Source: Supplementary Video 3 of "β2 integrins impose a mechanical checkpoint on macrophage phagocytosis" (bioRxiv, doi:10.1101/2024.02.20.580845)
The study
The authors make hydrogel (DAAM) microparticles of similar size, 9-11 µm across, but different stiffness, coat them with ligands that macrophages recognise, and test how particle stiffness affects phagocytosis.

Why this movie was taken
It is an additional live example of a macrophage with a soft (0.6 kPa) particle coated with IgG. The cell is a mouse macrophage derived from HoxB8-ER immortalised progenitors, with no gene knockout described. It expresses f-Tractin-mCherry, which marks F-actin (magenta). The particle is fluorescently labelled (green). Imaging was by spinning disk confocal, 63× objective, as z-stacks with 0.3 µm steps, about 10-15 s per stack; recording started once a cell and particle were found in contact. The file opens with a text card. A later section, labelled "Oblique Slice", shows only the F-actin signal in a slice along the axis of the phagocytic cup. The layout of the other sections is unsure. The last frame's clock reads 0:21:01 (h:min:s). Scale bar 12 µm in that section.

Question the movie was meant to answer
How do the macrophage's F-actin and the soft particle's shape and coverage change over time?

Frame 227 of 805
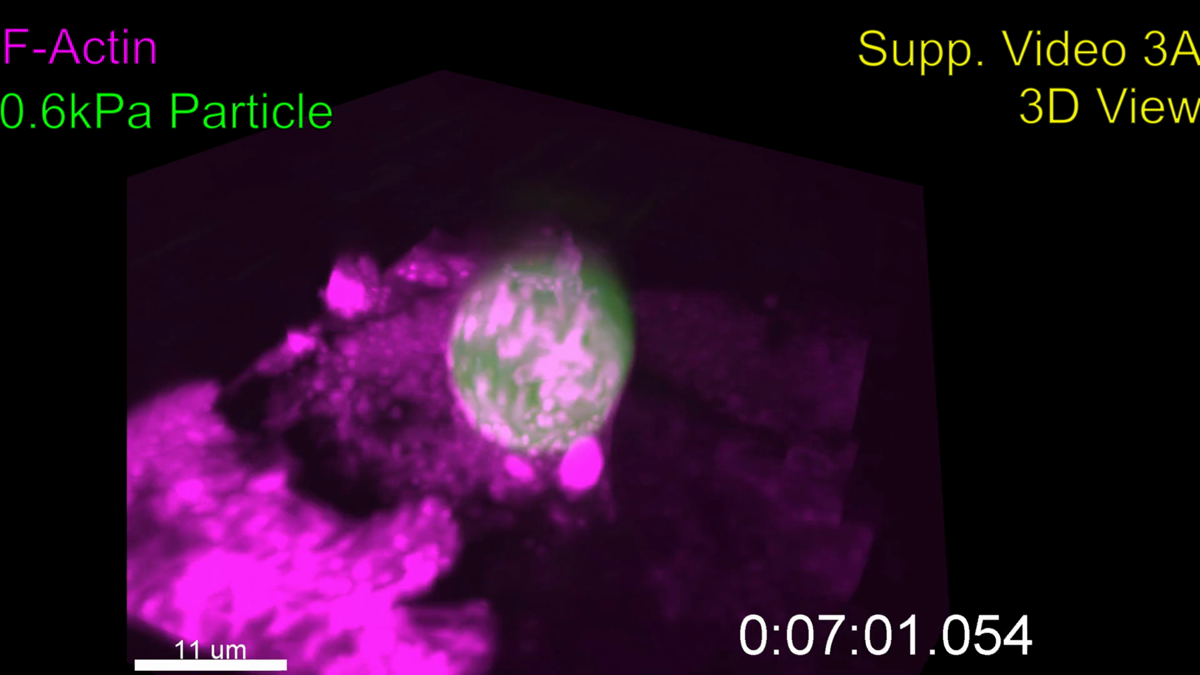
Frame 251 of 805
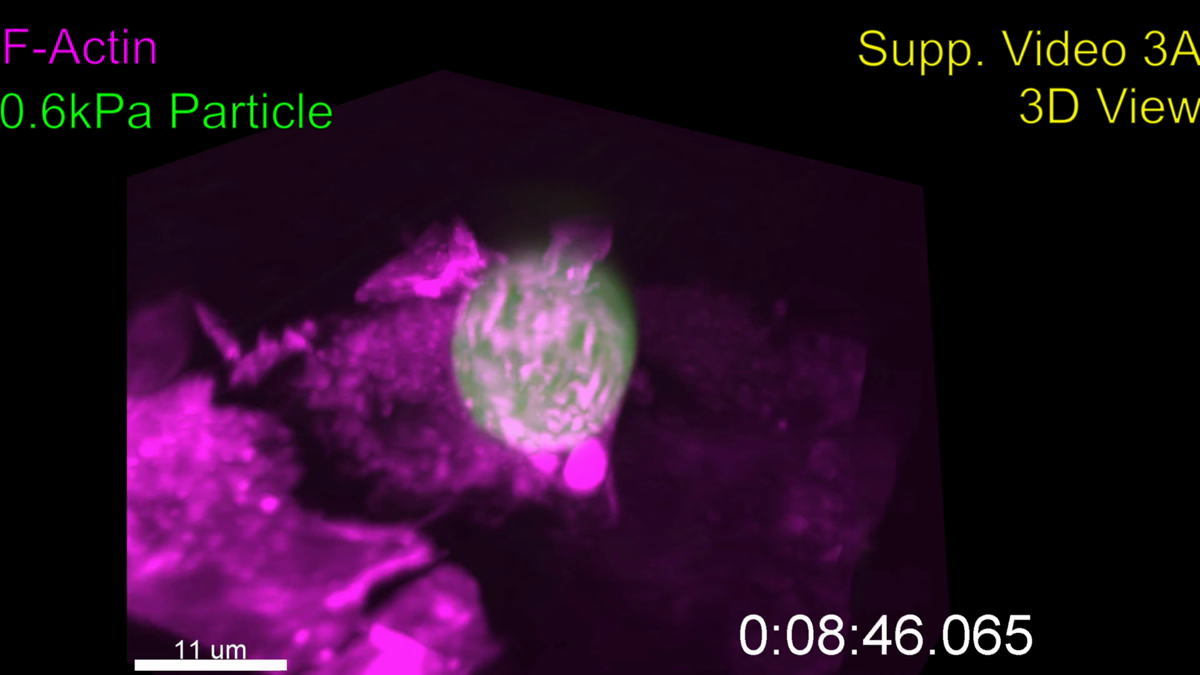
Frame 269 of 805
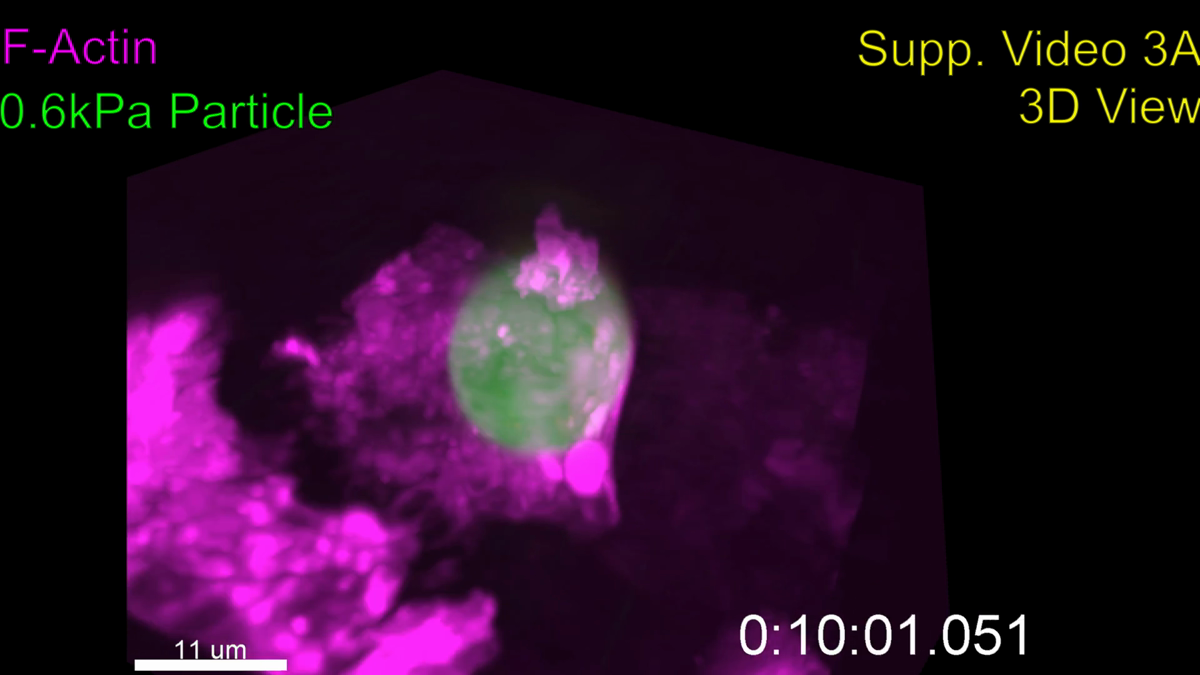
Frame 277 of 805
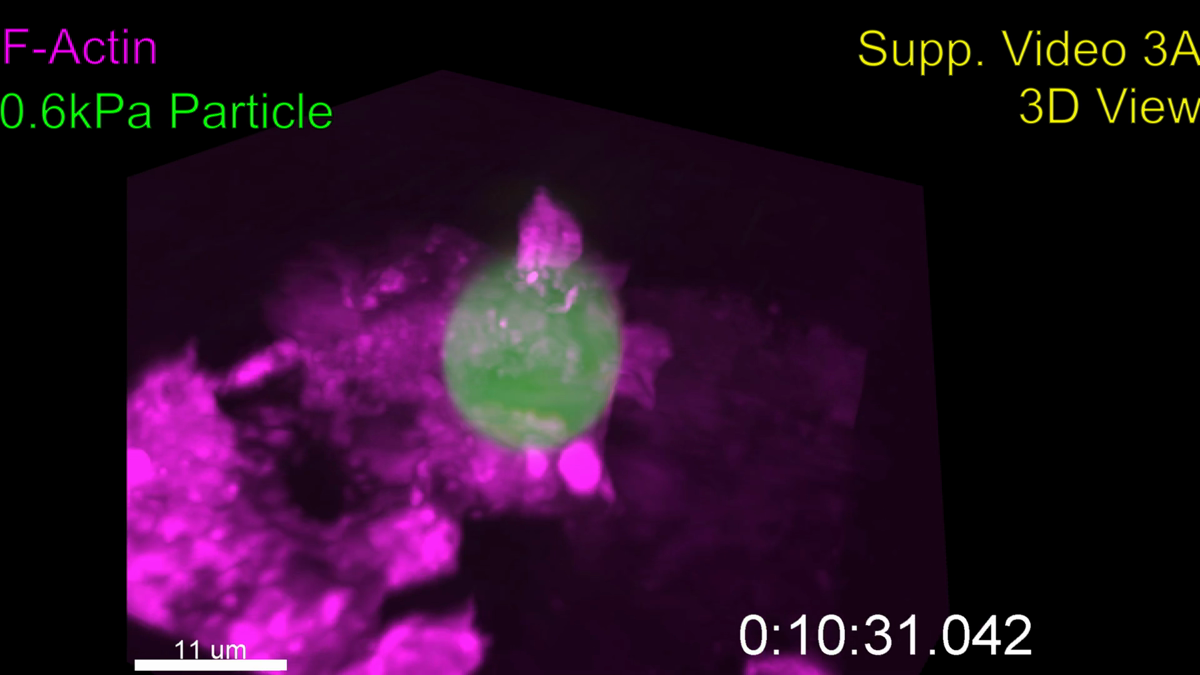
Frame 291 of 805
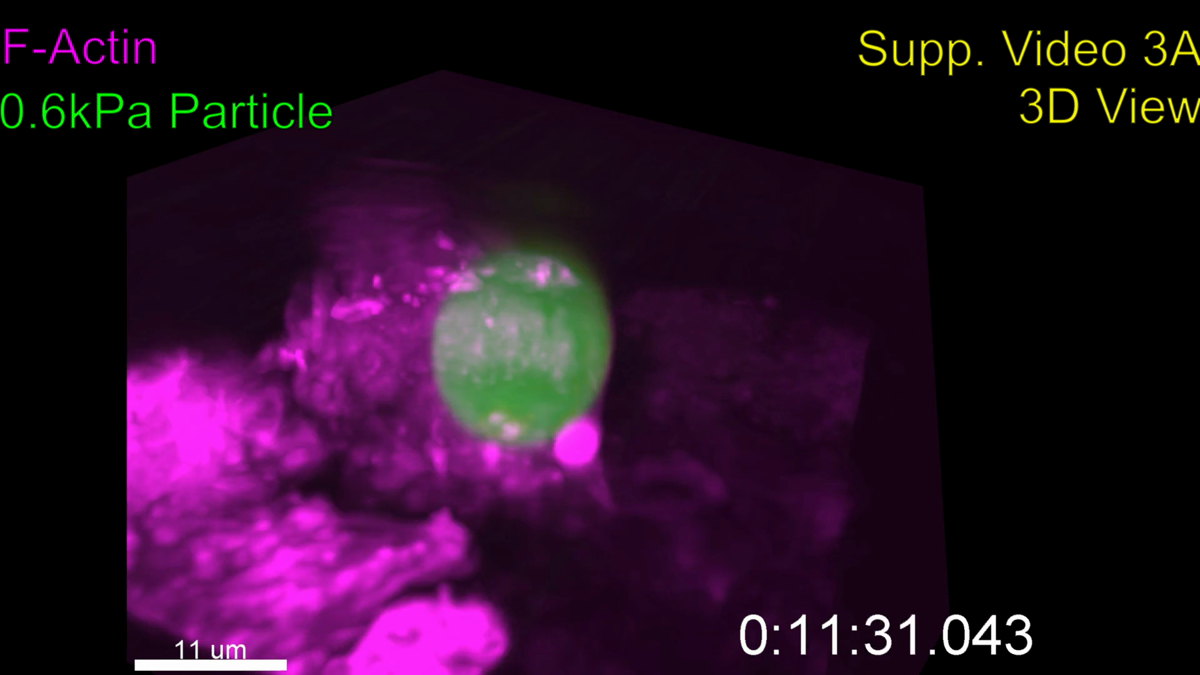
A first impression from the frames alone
The stall ends with a directional loss of F-actin that sweeps the cup in about a minute. Seen: after about 8 min of local F-actin turnover under a nearly still rim, dense actin disappears from the lower host-facing side near 9:01, then across the face by 10:01, while the far edge brightens and then clears by 10:31. In the slice, the walls arch in and a faint arc crosses the top at about 8-9 min, while one lower flank clears before the other. Known: on large IgG targets, base clearance accompanies and is needed for pseudopod advance (PMC4634337). Inference: the stall could be a failure to switch to disassembly, so that release is a one-sided switch rather than renewed pushing. The faint arc may start slightly before the main clearance, so clearance could be a consequence of closure.

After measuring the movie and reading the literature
Actin coat clears as slow cup closes
In one macrophage that finally swallowed a soft bead after a delay, the dense actin coat around the bead disappeared from one side to the other over about two minutes as the mouth closed; one of two stalled cups in the same paper lost and rebuilt its coat without closing, so losing the coat was not enough to end the delay there.

A macrophage holding a soft IgG bead keeps a patchy actin coat over the covered face for about eight minutes, then loses it as the cup closes. This is one cell, the only soft cup in the movies that stalls and completes, and no signalling or membrane readout exists, so its cause cannot be tested.

The loss is real and directional. In the 3D view the left third dims first while the right third brightens, then dims. Final clearance shifts from 8.9 min on the left to 10.4 on the right; a coarse block test gives p = 0.02. The sweep takes one and a half to two minutes, longer than first read. Cytoplasm in the slice keeps its signal, so bleaching is not the reason.

Order matters for interpretation. The mouth narrowed from 148 to 113 pixels by 4.6 min, stayed level to 7.9, then fell to 68 by 10.2. One of two flanks cleared at 6.4-7.4 min, inside that plateau and before the arc over the top appeared at 8.5. The other cleared at 9.6, with the renewed closing. This order fits clearance as a permissive step. Against it, similar local dips came and went during the stall in other sectors, and the upper wall gained actin as it closed, so closing was not disassembly alone.

The clearest contrary case is Video 2B. There the coat fell from 163 to 112 in one 15-second step and recovered to 149 within about a minute, with bare particle still exposed at 16:31. The same detector found no such fall in the other stalled cup, 2A. Thus one of two stalled cups cleared without closing. Clearance was not sufficient there; whether it is necessary is open. In stiff-bead example 1A the base clears while the ring advances.

The paper already infers from fixed cells that stalling reflects failure to clear central actin. The legend says only that phagocytosis completed, and Figures 3, S4 and 6 do not follow actin through that transition. Nearest in print is base clearance during pseudopod advance on large IgG beads, which needs PI3K (PMC4634337). Left as new are the one-sided timing in one soft-bead cup and the single collapse and rebuilding in an open cup. I rate this a new case of a known process; shared mechanism with the large-bead pathway is inference.

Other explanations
1) Clearance alone releases the stall. For: 1 of 2 flanks clears before closing resumes. Against: in 2B mean red fell 163 to 112 between 7:16 and 7:31, minimum 106 at 7:46, 149 by 8:46, and bare particle remained to 16:31. Under 10% as sufficient; about 40% as necessary but not sufficient.
2) Clearance follows sealing. For: most of the face clears at 8.9-10.4 min as the arc forms; a membrane lip poor in actin could have sealed earlier. Against: one flank clears 1-2 min before the arc; 2B clears unsealed. About 30%.
3) Whole-cup actin cycling that coincided with closure. For: 2B collapses and rebuilds; actin returns on the Video 3 particle near 19 and 21 min. Against: the largest one-step fall is 31% in 2B but 14% in Video 3, and that one is at frame 409, after closure; the Video 3 sweep is gradual. About 20%.
4) Artefact, bleaching or rotation. Against: two views agree, one sector rises while another falls, cytoplasm holds. Rotation of a patterned coat cannot be wholly excluded without tracking marks. Under 5%.
1-3 are not exclusive.

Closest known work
Nearest: PMC4634337 (opened): on 8.3 um IgG beads F-actin disassembles at the cup base as pseudopods advance, with loss of active Rac/Cdc42; PI3K block leaves persistent actin and arrested cups. Same: clearance during advance. Differs: no bead-softness stall with later release. Left as new: timing and one-sided order in one soft-bead cup.
PMC13142426 (opened): Myo1e/f-null cells on DAAM beads stall, recede and reattempt; in wild type a ring persists to closure, then an actin cap. No release sweep in the passages read.
PMC8585483 (opened): teeth and ring on soft DAAM beads; frequent failure; sudden completion or release by 'popping'. No dumbbell or jump seen here.
PMC12111861 (review, opened): actin waves in flat frustrated phagocytosis disrupt cortical actin within the wave; flat geometry.
PMC12716991 (not opened; abstract): low target tension favours trogocytosis.

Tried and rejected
My first claim that the mouth crept shut throughout the stall: the fit-independent gap shows a plateau at 4.6-7.9 min, so it is withdrawn. Earliest half-times of 6.5 min (slice) and about 8 min (3D) touched a search floor; recomputed without it. The pixel-shuffle null was replaced by a block test, p = 0.02. Bleaching, splicing and saturation did not explain the loss. Video 2B: apparent particle shrinkage and the host-patch reading are confounded by masks and drift and are not used; the ortho panel supports real loss, pixels above 200 falling from 3.8% to 0.

